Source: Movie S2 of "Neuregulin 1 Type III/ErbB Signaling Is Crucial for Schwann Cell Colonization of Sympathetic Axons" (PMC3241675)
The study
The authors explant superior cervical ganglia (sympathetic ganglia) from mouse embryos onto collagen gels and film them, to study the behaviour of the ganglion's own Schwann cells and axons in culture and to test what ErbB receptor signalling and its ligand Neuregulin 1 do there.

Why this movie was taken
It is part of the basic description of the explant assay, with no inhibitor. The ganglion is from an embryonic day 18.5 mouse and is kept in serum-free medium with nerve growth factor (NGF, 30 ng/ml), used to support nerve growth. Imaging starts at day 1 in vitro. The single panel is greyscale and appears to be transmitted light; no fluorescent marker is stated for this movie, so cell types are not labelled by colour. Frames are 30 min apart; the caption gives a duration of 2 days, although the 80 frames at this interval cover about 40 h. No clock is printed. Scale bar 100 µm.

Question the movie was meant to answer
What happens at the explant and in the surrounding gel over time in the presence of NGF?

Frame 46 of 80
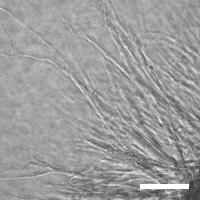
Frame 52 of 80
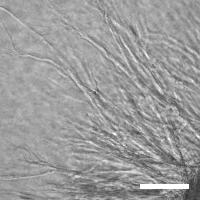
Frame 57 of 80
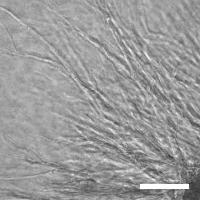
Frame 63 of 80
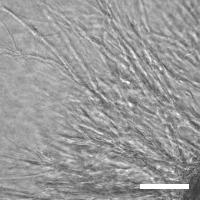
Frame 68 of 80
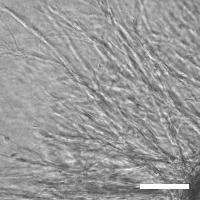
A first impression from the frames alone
Thick, blunt elements advance as a broad front into a sector where few or no axons are visible ahead of them. Seen: on the long strands, thin processes clearly run ahead of thick ones. In the sector between them, the blunt, tapered elements move outward for many hours over gel with only very faint striations ahead. Distinct thin processes there appear mainly near the end. Established knowledge: Schwann cells usually follow axons, while fibroblasts can invade collagen without them. Inference: the axon-first order may differ by sector. This front could be glia or fibroblasts moving with little axonal guidance, a cohort of late axons advancing together, or cells on axons too thin to resolve. It bears directly on whether glia need axons as tracks.

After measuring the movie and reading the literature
Broad outgrowth front is not proven axon-free
A broad band of thick, parallel elements does creep outward from the ganglion, but faint outward-pointing texture lies just ahead of it and single axons could be too faint to see, so this unlabelled movie cannot show whether glia advance there without axons.

The test this claim needs, axon and cell labels in the moving front, does not exist for this movie. What follows concerns one sector of one explant.

The front of thick elements is real. It moves from 106 px at frame 32 to 173 px at frame 76, about 6 um/h. Frame drift is negligible. All six gel patches tracked move toward the explant, by 10-20 um by frame 59, so the front is not carried by the gel.

Whether the gel ahead is free of axons is not settled. I repeated the texture test with three background treatments. Outward-pointing texture 5-15 px (10-30 um) ahead exceeded everything in the earlier empty gel in 6 of 6 sampled frames under all three. Farther out it depended on method: at 15-25 px, 6, 3 and 6 of 6; at 25-35 px, 4, 1 and 6 of 6, the last treatment being lenient. In narrow slices the 5-15 px lead held in only 11, 10 and 18 of 24 slice-frames. Thus something radial leads the blunt elements by a short distance, in patches. It may be axons, cell processes or pulled collagen, and smoothing may add a little. An artificial line as faint as 3-5 grey levels hardly changed the score, so faint axons cannot be excluded anywhere. Spikes ahead of some tips are visible by eye.

The other movies lean toward the ordinary order but do not decide it. Two of two unlabelled controls show fine lines before coarse elements by eye. S100-GFP cells lie mainly on or behind fibres. Under ErbB inhibition a broad front still advances, described by the authors as bare axons. S6 does not show the front.

The paper reports axons first, then a wave of cells. Its stained controls mostly agree: axons run past nearly all nuclei in Figure 5E, and nuclei trail tips in Figure 2A. Against this, Figure 5C-D shows a few cells at the margin, including two S100-positive ones, where an underlying axon is unclear. Schwann cells passing axons are already known from injured nerve.

I give 65% to late axons with Schwann cells close behind, 15% to Schwann cells slightly ahead in places, and 10% to fibroblasts or other cells. Front, speed and gel pull are measured; identity, guidance and cause are untested. Staining mid-front for tubulin, S100/Sox10 and a fibroblast marker with collagen reflection would decide it.

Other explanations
1. Schwann cells slightly ahead of axons in places. For: patchy lead; in control Figure 5C two S100-positive cells lie at the sparse left margin and in 5D a few nuclei lie at or beyond the dense axon edge, some without a clear axon under them at this resolution; overtaking is known in injured nerve. Against: Figure 5E, Figure 1C-D and Figure 2A show axons distal to nuclei. About 15%.
2. Fibroblasts or other cells invading gel. For: inward gel pull in 6 of 6 patches. Against: axons and Schwann cells may also pull; no fibroblast stain exists in the paper; S100 cells dominate Figure 1B. Some Figure 5 nuclei show little red, so identity is open. About 10%.
3. Traction-aligned collagen explains the texture ahead. For: measured gel movement. Not tested separately; it would remove the evidence for leading axons but not prove their absence. About 30% that it contributes substantially; compatible with the others.
4. Drift or focus artefact creating the front. Against: checks. Under 3%. Focus could still hide axons in a thick gel.

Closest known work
PMC3241675 (source, opened): same assay, cells follow axons as a wave; sectors not resolved. PMC3445819 (opened at passages): same group and assay; Schwann cells migrate along axons to distal regions; no statement found about cells ahead of axons. PMC6914761 (opened at passages): nearest on the order question; in injured mouse sciatic nerve axons lead at day 4, then a few Schwann cells pass the axon front from day 5; differs in being adult, in vivo and labelled. PMC2515305 (opened at passages): pelvic ganglia on collagen gels; no order found in the passages. PMC3544780 unavailable. Left as new: nothing established; only an untested question about one sector.

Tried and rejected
Fixed energy thresholds ran to the image edge as gel changed. First anisotropy edge mixed inner dips with the front and was dropped. Line kymographs did not separate moving cells from elongating bundles. Correlation width was 2.7-3.3 um at the front and 2.9-3.1 um in the earliest outgrowth, so uninformative. My earlier statement that radial structure commonly leads by 20-50 um (fixed background) did not hold without background subtraction and was narrowed to 10-30 um.

